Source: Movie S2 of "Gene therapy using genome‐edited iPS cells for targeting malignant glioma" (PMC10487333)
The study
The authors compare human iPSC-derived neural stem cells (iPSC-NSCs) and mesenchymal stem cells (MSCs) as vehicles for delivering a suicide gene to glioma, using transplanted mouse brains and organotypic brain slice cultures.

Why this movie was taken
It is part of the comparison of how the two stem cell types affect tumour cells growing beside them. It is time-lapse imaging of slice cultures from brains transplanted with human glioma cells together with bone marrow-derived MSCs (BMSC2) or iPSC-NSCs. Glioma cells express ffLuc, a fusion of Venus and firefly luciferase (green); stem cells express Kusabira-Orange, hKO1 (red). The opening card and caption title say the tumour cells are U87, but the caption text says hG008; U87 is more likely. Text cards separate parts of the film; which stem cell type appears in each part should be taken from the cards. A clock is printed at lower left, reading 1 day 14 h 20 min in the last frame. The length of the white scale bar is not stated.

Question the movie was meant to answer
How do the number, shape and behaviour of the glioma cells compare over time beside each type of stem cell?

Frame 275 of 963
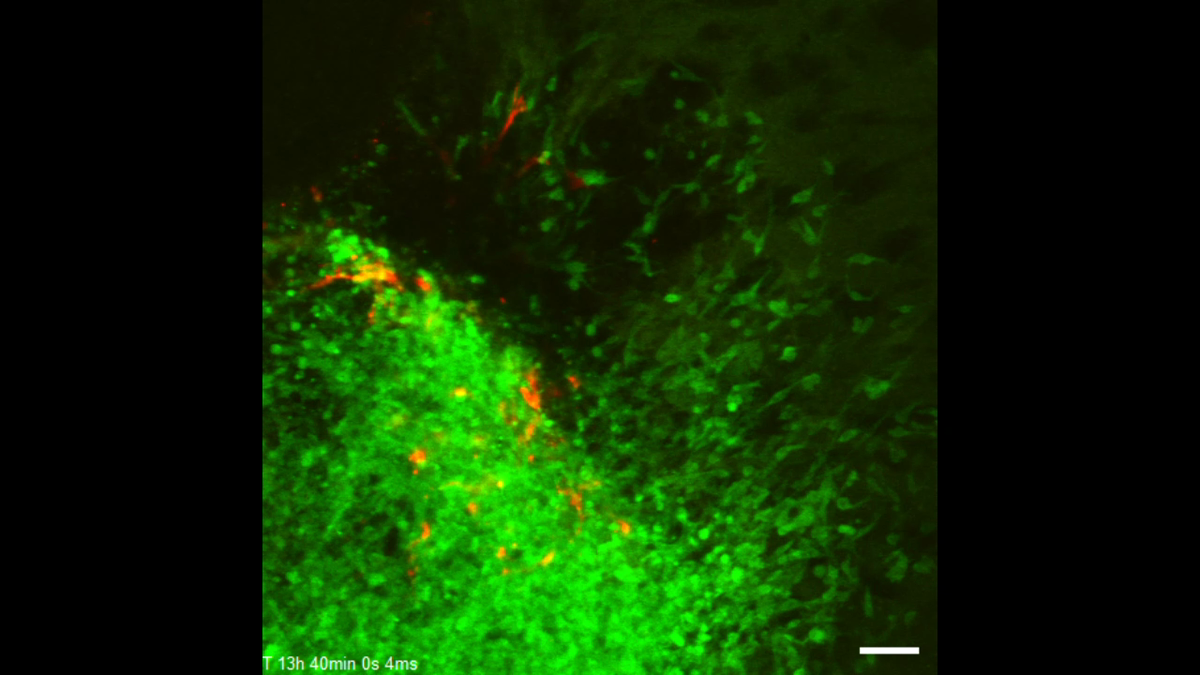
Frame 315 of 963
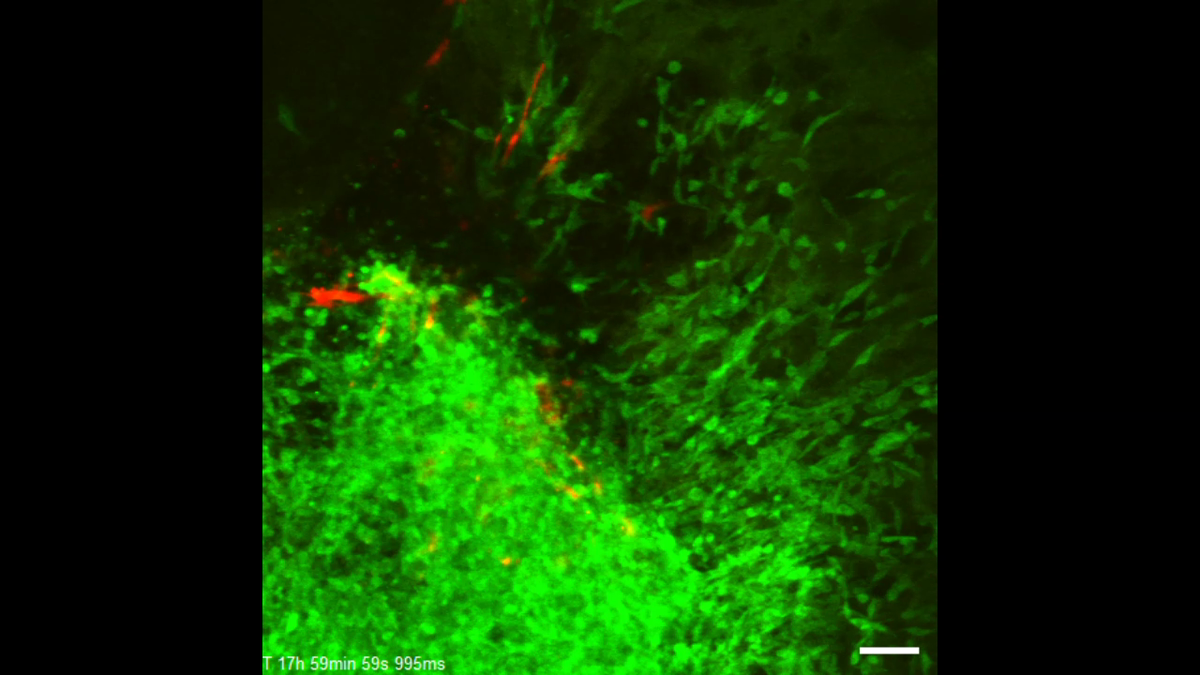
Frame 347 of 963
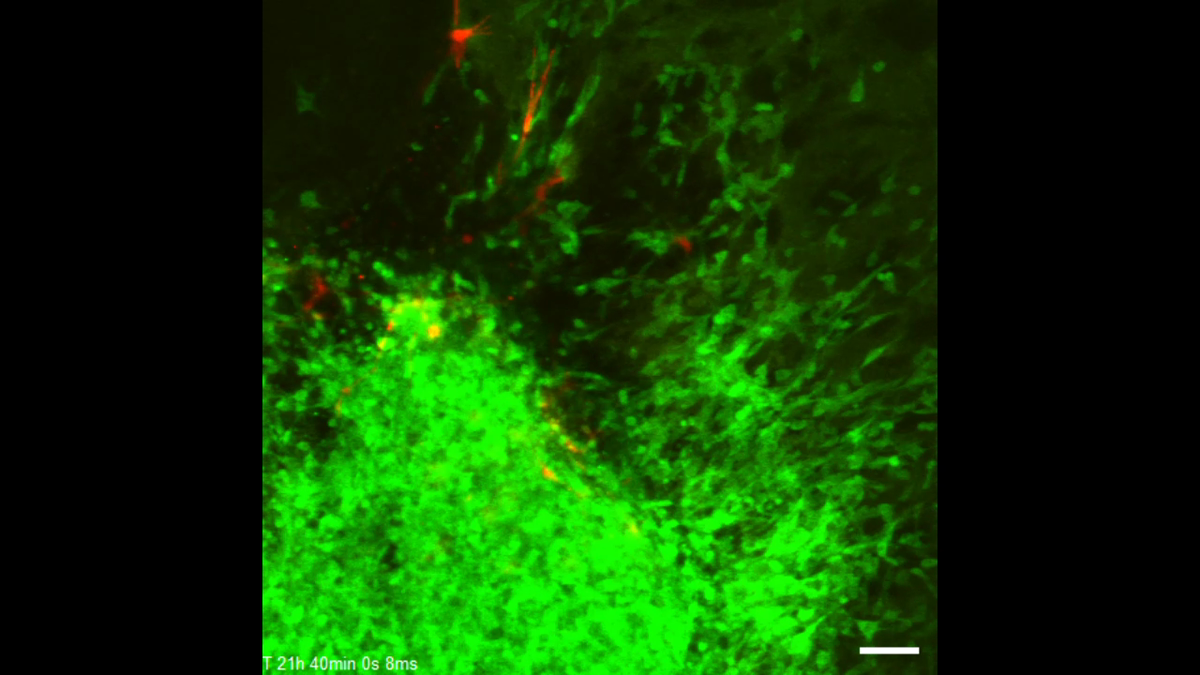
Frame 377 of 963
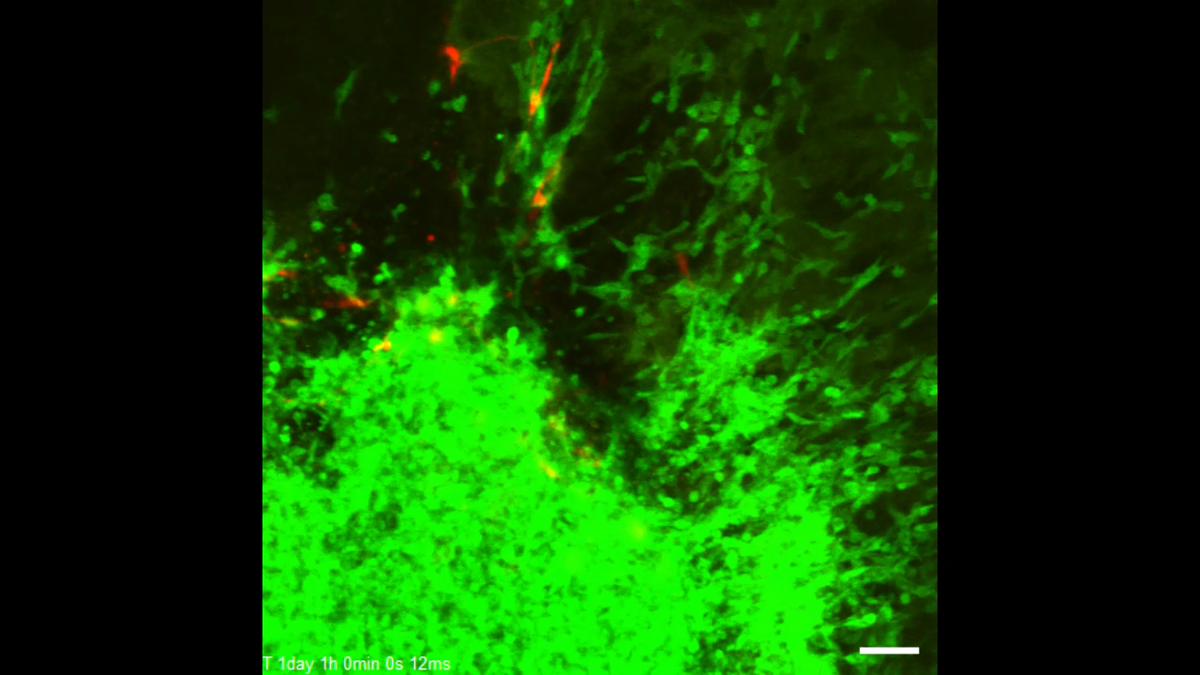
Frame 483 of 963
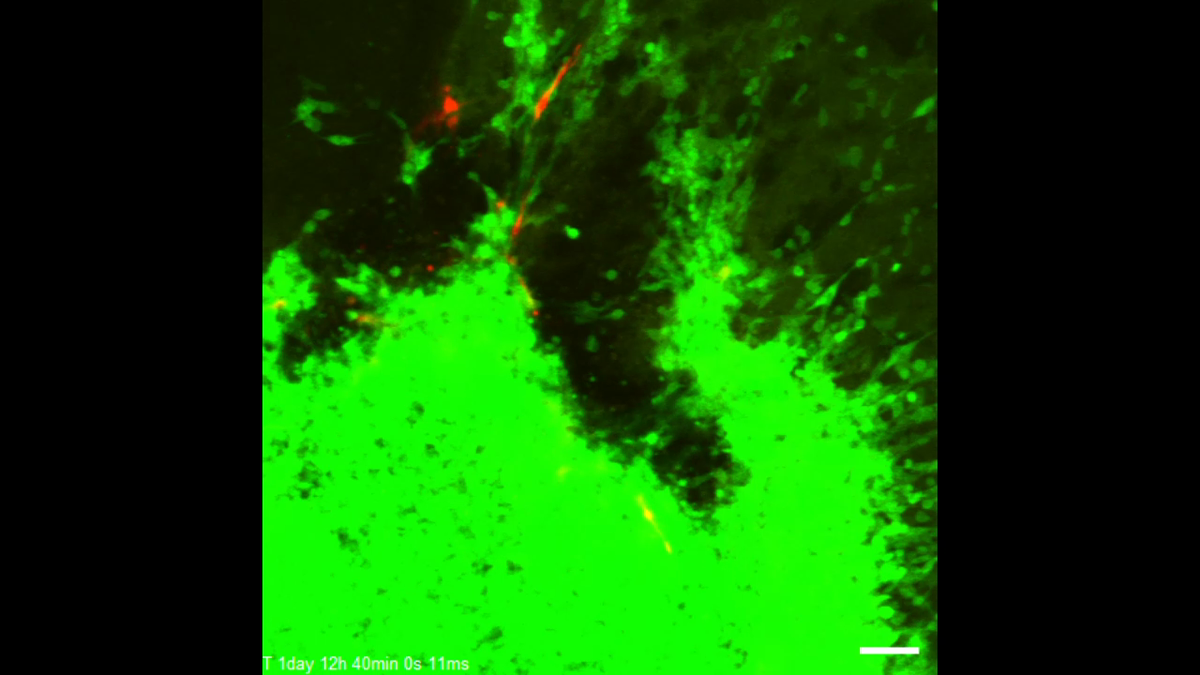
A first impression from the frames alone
Invasion reverses: dispersed glioma cells gather into islands that fuse with the core, and the outer tissue loses scattered cells. Seen: single and branched glioma cells fill a broad zone by 13 h 40 min. They form dense patches by about 21 h and a sharp-edged island by 25 h, then a lobe fused with the core by 36 h 40 min, while fewer scattered cells remain between and beyond. Known: U87 cells adhere to each other and contract in culture. Inference: invaders act as seeds that pull neighbours back together, so bulky tumour may partly be built by dispersal followed by reaggregation, not only by outward growth. Saturating ffLuc and division could exaggerate the effect.

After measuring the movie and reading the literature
Glioma retreat is mostly dragged brain tissue
In one brain slice seeded with glioma and mesenchymal stem cells, tumour cells spread out, packed into an island that joined the main tumour, and later drifted back towards it, but in the outer zone that could be measured they moved back no faster than the brain tissue around them, which was itself shifting towards the tumour.

What cannot be tested comes first. There is one U87+MSC slice, no glioma-alone slice, no depth data and no block of contraction or adhesion, so cause is not shown, nor is any role for MSCs.

The first reader saw invading U87 cells spread, then draw together into islands that fuse with the tumour. That sequence is there: single cells fill the far side of the dark gap by 14-18 h, condense into patches by about 21 h and become a sharp-edged lobe continuous with the core. Brightness is a poor witness, since the core also saturates over these hours; division and Venus build-up can fill the lobe. Emptying of the outer tissue is weak: counts fall modestly near the edge and shell fluorescence does not fall.

From about 30 h, outer cells do move inward in the image, by 2.4-3.4 px per 2 h at three linking limits, and 71-80% of tracks outside the mass end nearer it. When the earlier outward phase turns is not firm.

The main result is that the ground moves too. Of 20 tiles of unlabelled host tissue, 16 could be followed from 3 to 42 h and all 16 ended nearer the mass, having moved 17-80 px (bar 58 px; tiles overlap). Motion is greater near the mass, begins after invaders arrive, and stretches the tissue: two landmarks separated by about 37-62% more, and dark bundles became streaks pointing at the lobe. Stage drift cannot do this. Subtracting local tissue motion leaves late cells with no inward movement: 13 of 24 to 22 of 41 tracks were outward at 27-33 h, and 17 of 30 to 20 of 38 at 33-39 h. Outer cells are therefore carried, not crawling home. An earlier idea, that cells crawl outward against the moving tissue, holds at the looser link limits but not clearly at the strictest, so I do not claim it. Events inside the early island cannot be resolved.

That contractile tumour cells do the pulling is inference. It fits glioma cells pulling vessels in slices (PMC11082118), spheroids drawing in collagen (PMC11069407) and U87 aggregates coalescing in Matrigel (PMC4366230). Against it, tissue in the NSC slice also converged by 12-33 px, like the far tiles here, so general slice remodelling contributes.

The source text and legends report U87 number and pseudopods only; the panels of Fig. S3 could not be opened. Next: tissue landmarks in depth stacks, sparse nuclear labels and myosin II blockade, with glioma alone and with each stem cell. Invasion in slices should be measured relative to tissue.

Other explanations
1) Active homing and reaggregation by crawling back (first reader). For: islands form, and cells approach the mass in image coordinates. Against: after subtracting tissue, mean motion is nil or outward, never inward. Untested inside the island at 20-26 h, where no tissue tile can be followed. About 15-20% as the main cause of the late return; open for the island's first condensation.
2) Local division plus Venus build-up and saturation fills the lobe. For: core brightens to saturation over the same hours and shells do not lose fluorescence. Does not explain moving tissue. About 65% as the main source of lobe brightness.
3) Passive slice remodelling (flattening, healing or widening of the gap, general contraction), with tumour cells as passengers. For: the NSC slice converges by 12-33 px, similar to the far tiles of the MSC slice (17-25 px). Against: tiles near the invaded zone move two to three times further. About 35% as main driver.
4) Stage drift: excluded as sole cause by graded, stretching motion.
5) Cells leaving the focal plane: not excluded, no depth data; does not explain tile motion.
6) MSC-led contraction or scaffolding: few red cells in the outer zone, no glioma-alone control; cannot tell.

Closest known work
Nearest: PMC11082118 (opened). U251 and patient-derived glioma cells in mouse brain slices pull vessels towards themselves as they advance. Same: glioma in slice, tissue displaced towards tumour cells. Differs: single cells, local and transient.
PMC4366230 (opened): aggregates of tumorigenic lines including U87 coalesce in Matrigel; outgoing cells contact, contract and pull aggregates together. Same: exit then coalescence. Differs: gel, hundreds of hours, no host tissue.
PMC11069407 (opened): GL261 spheroids draw far-field collagen inward before migration. Differs: gel, before invasion.
PMC6590889 (opened): activated fibroblasts speed coalescence of MDA-MB-231 cells in Matrigel.
PMC10585335 (opened): stromal cells alter collagen deformation by spheroids.
PMC6503361 (opened): same group's slice imaging; passages read do not describe this.
Search results only: PMC7192581, PMC9232499. PMC6601557 could not be opened.
Left as new: tissue-scale displacement of brain parenchyma towards a U87 mass over about a day, and outer invaders carried with it.

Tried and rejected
My first version said cells crawl outward while tissue is dragged inward; the repeat at three link limits does not support that firmly at the strictest limit, so it is withdrawn as a finding. Four of 20 tiles lost the match at some step and are not counted. Whole-frame phase correlation: dominated by saturated core and fixed bar. Masked phase correlation in the upper-left and lower-right-hand tiles: inconsistent. First template matching hit its search limit with 5-h steps; repeated with 3-h steps and several tile sizes. Island brightness as evidence of gathering: rejected. Optical flow at 2-10 h near shell: 376 pixels, not used. A check returned nothing; rerun in lighter form, leaving Movies S1 and S3 without tissue tracking. Division not counted (density, 20-min steps).

